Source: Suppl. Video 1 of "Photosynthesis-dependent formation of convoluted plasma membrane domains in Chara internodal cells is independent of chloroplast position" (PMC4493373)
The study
The authors stain living cells of the Chara thallus and use confocal and electron microscopy to examine where charasomes occur. Charasomes are convoluted plasma membrane domains, known from the long internodal cells of light-exposed thalli. The authors ask how they relate to chloroplasts, neighbouring cells and wounds.

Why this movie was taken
It is part of the survey of nodal cells, the small cells of the nodes between internodes, which vary in shape and cytoplasmic organisation. It shows one living nodal cell. Red is chloroplast autofluorescence. Green is FM1-43, a plasma membrane dye and endocytic marker that accumulates in charasome membranes; it can also stain endosomes, wound walls and epiphytes. Yellow arrows were added by the authors to mark green spots of interest. Single panel, confocal, probably one optical section; 16 frames, 2.58 s apart, printed clock 0 to 38.7 s. Scale bar 25 µm.

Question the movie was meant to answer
How do the chloroplasts and the FM1-43-stained structures in this nodal cell behave over time, and does either change position?

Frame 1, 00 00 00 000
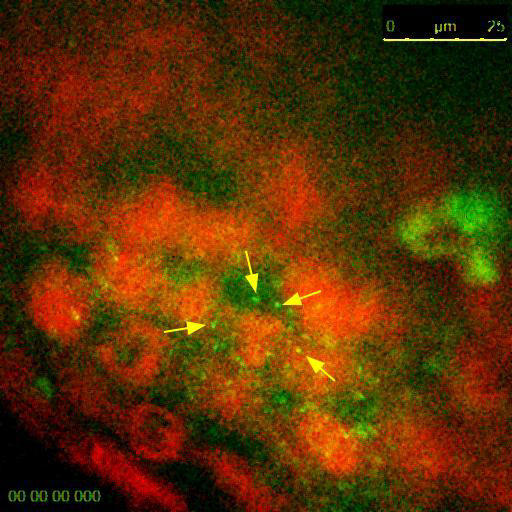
This is a living nodal cell of Chara, in which chloroplasts share a thin peripheral cytoplasm with the plasma membrane and its infoldings. In the long internodal cells, chloroplasts are known to be anchored in the cortex while actin and myosin drive rapid streaming of the endoplasm beneath them. Nodal cells vary more in their organisation, so anchoring cannot be assumed here. Charasomes there are convoluted plasma membrane, rich in proton pumps and thought to aid acidification and carbon uptake. They should hold their place at the cell surface, whereas endosomes carrying internalised FM1-43 could travel with the cytoplasm. The movie tests which structures stay put.

At time zero, chlorophyll autofluorescence shows crowded chloroplasts about 10 µm across, some with a dim centre, possibly starch or a curved profile. FM1-43 labels small puncta, about 1 µm or less, in the gaps between chloroplasts and over or beside them, including the four arrowed ones. They are probably small charasomes, but endosomes would look similar in a single frame. A much larger, curved FM1-43-stained mass lies apart from the puncta; it could be an epiphyte, stained wall or a larger membrane patch. Whether anything moves is not yet known.

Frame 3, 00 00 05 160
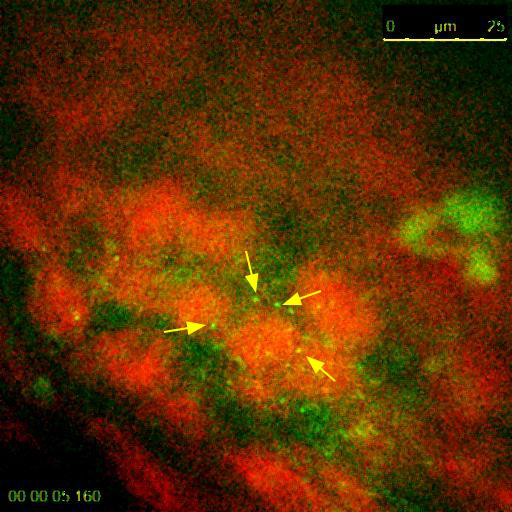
The nodal cell is moving some of its chloroplasts past FM1-43-stained sites that stay put. The rounded chloroplast beyond the lower puncta is gone from its place after one 2.58 s interval and a gap opens there. Near the cell margin, one of the two ring-shaped profiles is replaced by other chloroplasts. A shift of one chloroplast diameter per interval needs at least about 4 µm/s, consistent with actomyosin-driven streaming, but individuals cannot be followed and the true speed could be much higher; internodal endoplasm streams at up to 100 µm/s (PMC8211606). Not all chloroplasts behave alike. The group left of the puncta, including the other ring, stays in place, its ring only filled in by added chlorophyll signal, and those around the central puncta barely shift, so some are probably tethered.

All four arrowed puncta keep their positions to within about a quarter of a micrometre, and so does the large FM1-43-stained mass, so drift of the whole cell cannot explain the chloroplast movement. This favours puncta fixed at the plasma membrane, probably small charasomes, over endosomes carried by the stream, although tethered endosomes remain possible.

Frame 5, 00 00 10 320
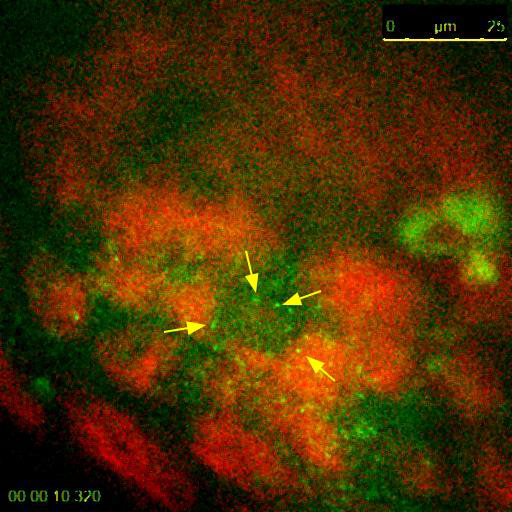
The nodal cell has now lost the chloroplast that lay between the four arrowed puncta. It held its place until 7.7 s and is gone by 10.3 s, probably carried off by the stream, although it could have moved deeper rather than sideways. A chloroplast can thus pause for several seconds and then leave. The one at the lowest arrowed punctum does not leave, nor do those to the left of the puncta, and another chloroplast now occupies the formerly chlorophyll-poor place to the right of the lowest punctum. Along the cell margin, by contrast, chloroplasts are again replaced or displaced from frame to frame, so anchored and streaming chloroplasts appear to share this cell.

The arrowed puncta stay where they were, and so does the unarrowed one beside the upper pair. Two puncta farther down, which lay at the edge of a chloroplast-free gap at 5.2 s, now have chlorophyll signal around them without having shifted. Most puncta are therefore not attached to the chloroplasts that pass them. Anchorage at the plasma membrane, as expected of charasomes, explains this best, though the dye alone cannot exclude immobile endosomes.

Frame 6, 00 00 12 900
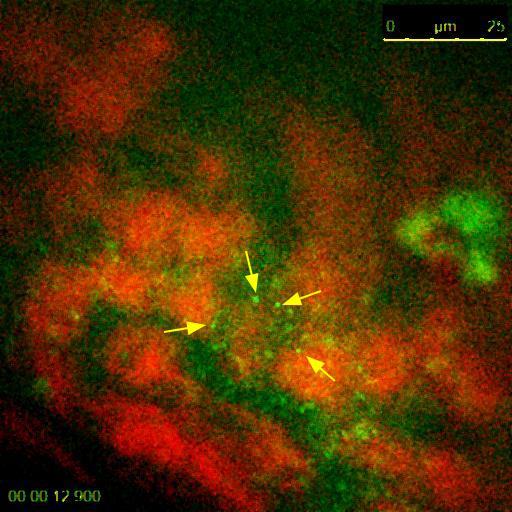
Streaming has again rearranged the chloroplasts within a single 2.58 s interval, this time clearing the area below the arrowed puncta. The chlorophyll signal that ran down from the lowest arrowed punctum toward the margin is cut short, and a chloroplast-poor channel now crosses that region. Along the margin, the two separate profiles have given way to one long band, though which chloroplasts formed it cannot be traced. Weak chlorophyll signal has returned between the arrowed puncta, probably from a chloroplast passing slightly out of focus. Several chloroplasts to the left hold roughly their places, so the stream still bypasses or slows around some of them.

The arrowed puncta have not shifted measurably. A further punctum below them is especially informative: chlorophyll surrounded it at 10.3 s, and it now sits at the edge of the channel in the same place. It was thus covered and then exposed as chloroplasts passed, which strengthens the case for anchorage at the cell surface, probably in small charasomes.

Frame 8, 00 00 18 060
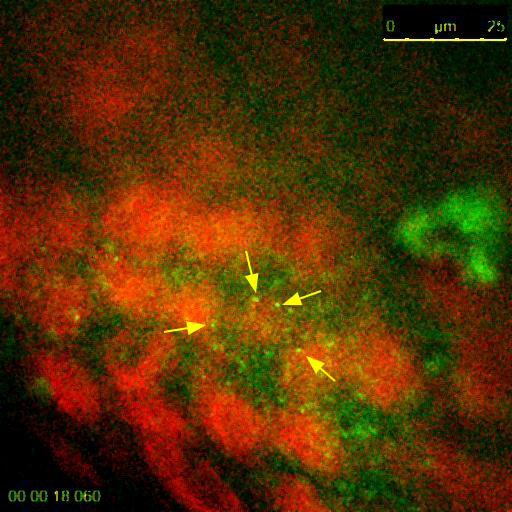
The nodal cell keeps streaming, but not all its chloroplasts take part. Near the margin, the long chlorophyll band breaks up by 15.5 s, and by 18.1 s two separate chloroplasts lie below the arrowed puncta, one partly filling the former channel. Above and left of the puncta, half a dozen or so chloroplasts have kept their places to within about half a micrometre since the start, as firmly as the puncta, and the chloroplast at the lowest arrowed punctum also stays. They are probably held in the cortex close to the membrane, as in internodal cells, while the mobile ones ride deeper, actomyosin-driven cytoplasm; one optical section cannot confirm this layering.

Between the arrowed puncta, the weak chlorophyll signal disappears at 15.5 s and returns at 18.1 s, consistent with successive chloroplasts passing slightly out of focus. The chloroplast at the lowest arrowed punctum dims on one side, probably because less out-of-focus chlorophyll adds to it. All four puncta stay put, and so do unarrowed puncta among the anchored chloroplasts on the left and at the old channel's edge. Puncta thus hold position beside both fixed and moving chloroplasts, supporting their own anchorage, probably as small charasomes.

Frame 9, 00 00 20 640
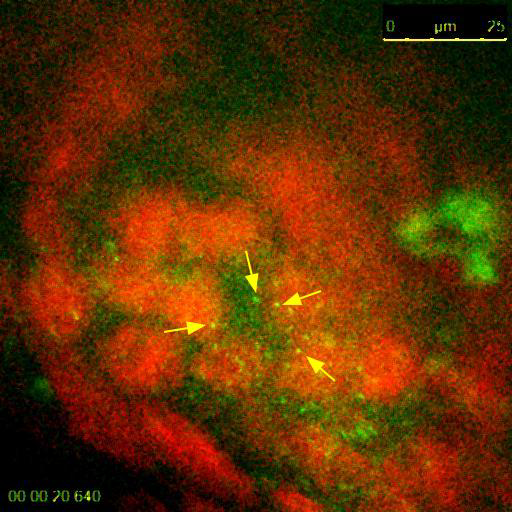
Streaming has exchanged chloroplasts and chloroplast-free cytoplasm around the arrowed puncta within one interval. The weak chlorophyll signal between the upper pair and the left punctum is gone, while the gap just below now partly fills with chlorophyll. The two chloroplasts farther down have left the section, reopening a channel, and the margin again carries a long band. Such swaps set only a minimum of several µm per second, because identities and direction cannot be traced. The group above and left of the puncta takes no part in this turnover, nor does the chloroplast at the lowest punctum. The place to the right of that chloroplast stays occupied, though its chloroplast shifts by a few micrometres between frames or is replaced, so it is less firmly held.

All four puncta hold position, as do those among the anchored chloroplasts. The uppermost loses its chlorophyll background, but nothing suggests a change in its dye. The irregular FM1-43-stained cluster in the lower channel also stays in place while its chloroplast neighbours change. It may be a group of small charasomes, though clustered, immobile endosomes are not excluded.

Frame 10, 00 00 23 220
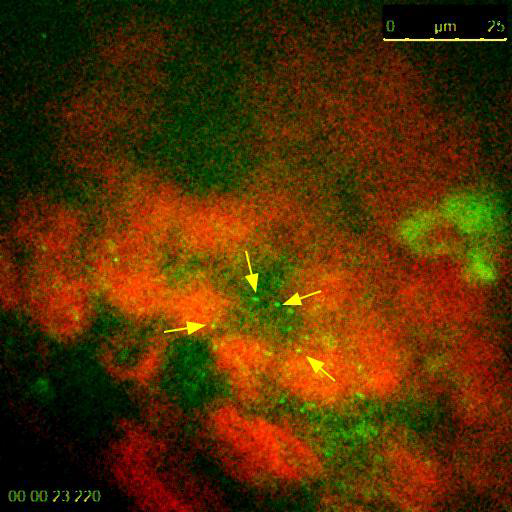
Streaming has swept chloroplasts away from around the anchored group without taking its members. The rounded chloroplast below and left of the left arrowed punctum now shows as a curved profile with a dim centre because the chlorophyll signal behind and beside it has cleared. It is most simply the same chloroplast that showed a dim centre in this place at time zero; it has not moved. Beside it a chloroplast-free gap about 10 µm across opens. The marginal band breaks up, leaving its upper stretch nearly empty of chlorophyll and two elongated chloroplasts farther along.

The chlorophyll behind the right-hand punctum of the upper pair also clears, exposing it and two unarrowed neighbours against chloroplast-free cytoplasm. None shifts measurably, nor do the other arrowed puncta or the lower cluster. The puncta look crisper because the overlying chlorophyll signal has gone; their FM1-43 signal has not risen. Their independence from passing chloroplasts again fits plasma membrane anchorage, probably as small charasomes. Far from this field of puncta, a faint FM1-43 speck shows against chloroplast-free cytoplasm where none was evident 2.58 s before. It could be a moving endosome or a particle outside the cell.

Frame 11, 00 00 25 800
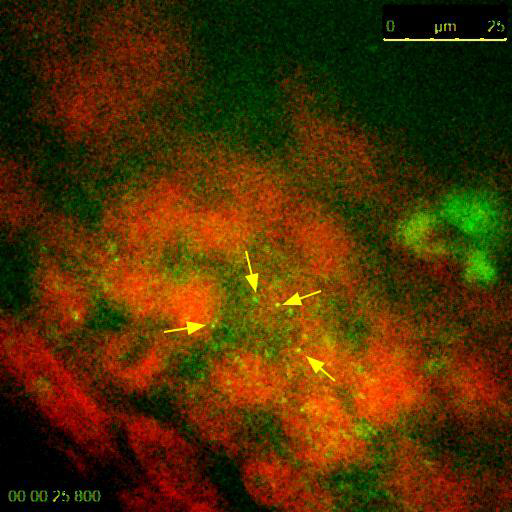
The stream has refilled the channel below the arrowed puncta: chlorophyll now covers much of it, while the chloroplast signal just below the lowest arrowed punctum thins. A long band of chloroplasts also occupies the left margin, which was almost empty 2.58 s earlier. It may be several chloroplasts in a file, or fewer smeared by moving during the scan. The chloroplast beside the left arrowed punctum and those above it remain, and the curved, dim-centred profile persists nearby, so turnover is still uneven.

The FM1-43 puncta do not follow this traffic. The arrowed four hold position; the right-hand one of the upper pair looks yellower probably because weak chlorophyll signal has returned behind it. Part of the lower cluster and a punctum at the old channel's edge remain visible in place amid the arriving chlorophyll. The large FM1-43-stained mass also keeps its shape as the chlorophyll haze around it clears, so it too lies outside the stream, whether epiphyte, wall or fixed membrane.

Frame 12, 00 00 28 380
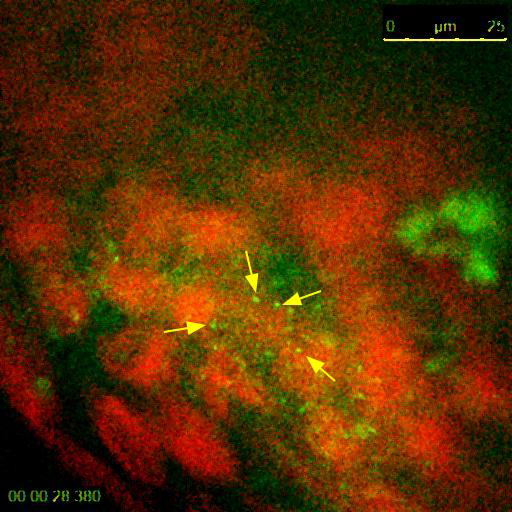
The stream has broken up the file of chloroplasts along the left margin. A thinner strip of chlorophyll remains at the very edge, separated by a wide chloroplast-free channel from two elongated chloroplasts that now lie farther in. Their long axes run roughly parallel to the margin, which may reflect alignment with the flow or disc-shaped chloroplasts seen edge-on. Weak chlorophyll signal also spreads between the arrowed puncta, probably from a chloroplast slightly out of focus, while a gap opens just above the upper pair. The chloroplasts left of the puncta again stay, including the dim-centred one, so the anchored group keeps its members while chloroplasts beside it are exchanged.

The arrowed puncta hold position. The left one looks larger and greener, but that could be less chlorophyll overlap or a small focus change. An FM1-43 spot near the margin, within the chloroplast band at 25.8 s, now lies at the channel's edge, unmoved. Fixed FM1-43 sites thus extend into the busiest part of the stream. At about 4 µm across, this one is much larger than the puncta and could be a bigger charasome, a wall deposit or an epiphyte.

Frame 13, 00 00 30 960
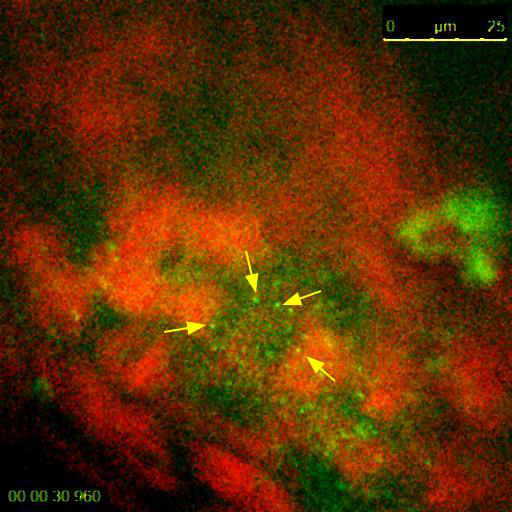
The stream has thinned the weak chlorophyll signal between the arrowed puncta, leaving the upper pair and the left one bordering a shared chloroplast-poor area. The chloroplast at the lowest punctum remains and stands out more clearly, as expected of an anchored chloroplast once the passing ones have cleared. At the left margin, the wide channel has filled with a long chlorophyll band, and one elongated chloroplast lies farther along the margin. Whether it is one of the two seen before cannot be told: at streaming speeds known from internodal cells, up to 100 µm/s (PMC8211606), the whole file could have been replaced within the 2.58 s interval. The chloroplasts left of the puncta stay. The dim-centred one has only its brighter edge standing out, probably because passing chlorophyll blurs the rest of its outline.

All four puncta hold position, as do the lower cluster, now with less chlorophyll behind it, and the marginal spot. The left punctum is small again, so its earlier enlargement was probably an overlap or focus effect rather than membrane growth. This again fits sites fixed at the plasma membrane, probably small charasomes.

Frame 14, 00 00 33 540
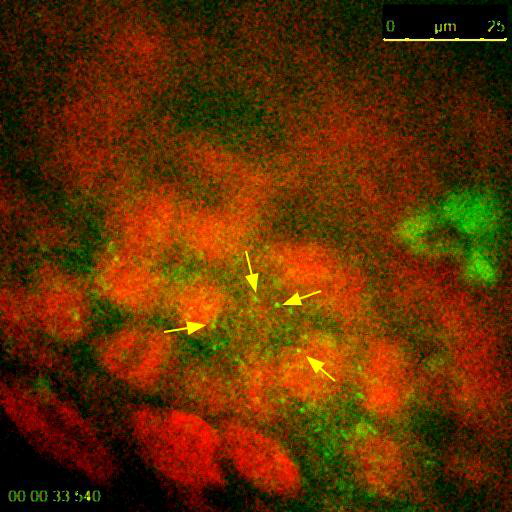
The stream has replaced the long marginal band with three separate, elongated chloroplasts, two of them end to end with their long axes along the margin. These two are sharply outlined, about 15 and 17 µm long and 8 to 10 µm wide, so the flow probably carries discrete chloroplasts in file, although scanning while they move could stretch them. Another chloroplast now fills much of the space above and right of the upper arrowed pair, which was chlorophyll-poor 2.58 s ago. The chloroplasts left of the puncta stay in place. The dim-centred one is clearly outlined again at the same site, so what changed was the passing chlorophyll or a slight shift in focus, not the chloroplast's position.

All four arrowed puncta hold position despite the arrival beside them. The stream also clears chlorophyll left of the lower cluster, making small FM1-43 spots there easier to see, while the cluster itself stays put. These were probably masked before rather than newly formed, again favouring membrane-anchored sites.

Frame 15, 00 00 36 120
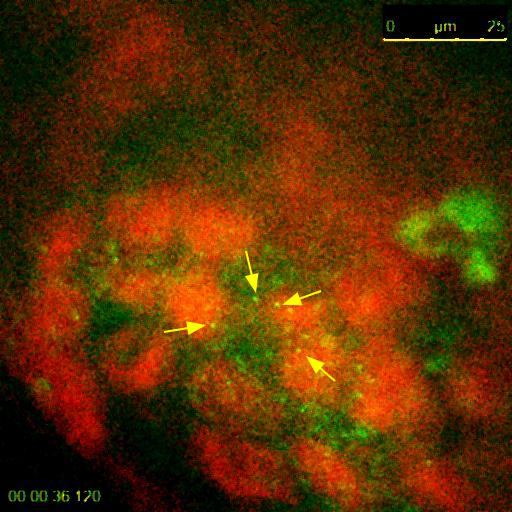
The stream has cleared the inner pair of marginal chloroplasts from their places, while new chlorophyll fills the left margin and two less sharply outlined chloroplasts lie farther along. If these were the same pair they would have advanced by only about one chloroplast length, but replacement by others is equally possible, so neither speed nor direction can be read from them. The chloroplast above and right of the upper arrowed pair has also gone, and chlorophyll now lies behind the pair's right-hand punctum and its neighbour. The chloroplasts left of the puncta stay, including the dim-centred one. Its outline stands out against newly cleared cytoplasm, with one edge brighter, as in several earlier frames.

All four arrowed puncta stay put, the right-hand one yellower only because chlorophyll now lies behind it. The marginal FM1-43 spot is engulfed by chlorophyll again without shifting, and chlorophyll covers part of the lower cluster's area. Repeated covering and exposure at fixed positions still favours membrane anchorage, probably in small charasomes.

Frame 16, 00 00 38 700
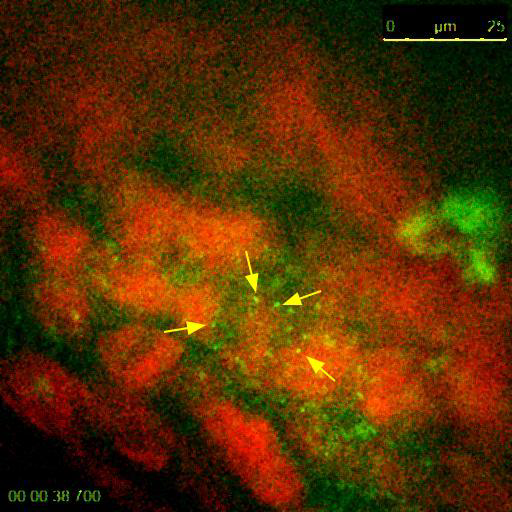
The stream has broken up the marginal chlorophyll band again. One rounded chloroplast now surrounds the fixed marginal FM1-43 spot, a dimmer one lies beyond it, and a profile about 25 µm long lies parallel to the margin. That is long for one chloroplast here, so it may be two in file or one smeared during the scan. The dim-centred chloroplast looks rounder again and has not moved. The whole group above and left of the arrowed puncta, like the chloroplast at the lowest one, still lies where it did at time zero, to within about a micrometre. These chloroplasts are therefore effectively immobile over 38.7 s; their profiles seem to swell or shrink as out-of-focus chlorophyll passes.

Chlorophyll has cleared behind the upper pair's right-hand punctum and its neighbour, so both look greener without moving. All four arrowed puncta and the lower cluster hold position. Streaming chloroplasts thus pass between anchored chloroplasts and fixed FM1-43 sites, as expected if cortex and membrane are stationary beside flowing cytoplasm. Excluding immobile endosomes would need electron microscopy.

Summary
This Chara nodal cell combines streaming chloroplasts, anchored chloroplasts and fixed FM1-43-stained sites. From 0 to 5.2 s, some chloroplasts leave or enter a place within one frame interval, needing at least about 4 µm/s and probably driven by actomyosin. The chloroplast between the four arrowed puncta holds until 7.7 s and is gone by 10.3 s; a channel opens below them at 12.9 s, then repeatedly fills and clears. Along the cell margin, chloroplast bands and files change in almost every frame to 38.7 s. By contrast, half a dozen or so chloroplasts above and left of the puncta, one with a dim centre among them, and the one at the lowest arrowed punctum stay in place throughout, the group as a whole to within about half a micrometre. They are probably held in the cortex; their outlines change as others pass out of focus.

The arrowed puncta, many unarrowed ones, the lower cluster and the large stained mass all stay in place while chlorophyll covers and exposes many of these sites. Whole-cell drift therefore cannot explain the chloroplast movement. The puncta are probably small charasomes, anchored as plasma membrane infoldings while the cytoplasm flows past, although immobile endosomes would look the same; FM dyes are known to label punctate organelles in the stationary cortex of internodal cells too (PMC8211606).

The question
Many chloroplasts change position, but an anchored group does not; the FM1-43-stained structures that can be followed do not move either. The movie answers this clearly. The arrowed puncta keep their positions to within about 0.25 µm in all 16 frames. A punctum below them is covered by chlorophyll at 10.3 s and exposed at 12.9 s, unmoved. The larger marginal FM1-43 spot lies in chloroplast-free cytoplasm at 23.2 s and within a chloroplast at 38.7 s, also unmoved, but at about 4 µm it may not be a charasome. A few faint FM1-43 specks far from the puncta show only briefly; they could be mobile endosomes or particles outside the cell. Two points are answered only partly: chloroplast speeds and paths, because streaming chloroplasts cannot be traced at 2.58 s intervals and may move much faster than the minimum, and the puncta's identity, because position and dye alone do not prove they are charasomes.

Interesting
1. Anchored and streaming chloroplasts coexist in one cell, and one chloroplast paused for over 5 s before leaving. The difference is clear; its cause is a guess. The anchored ones may be tethered in the cortex, as in internodal cells, or lie in stagnant cytoplasm. Fast z-stacks with labelled actin, before and after cytochalasin or latrunculin, could separate these.

2. The followed puncta persist for 38.7 s without visible merging or loss, suggesting stable membrane domains. I am fairly sure of their persistence, but not of slow membrane exchange, since dye could turn over unseen. Photobleaching recovery, longer recordings and correlative electron microscopy could test both.

3. Fixed puncta lie on or beside anchored chloroplasts and also where chloroplasts come and go. If these are charasomes, a lasting chloroplast neighbour may be unnecessary to keep them; intermittent or cell-wide photosynthetic signals might suffice. This is speculative, because how they formed was not seen. Comparing puncta number with local chloroplast occupancy over hours, in light, darkness and with photosynthesis inhibited, would test it.

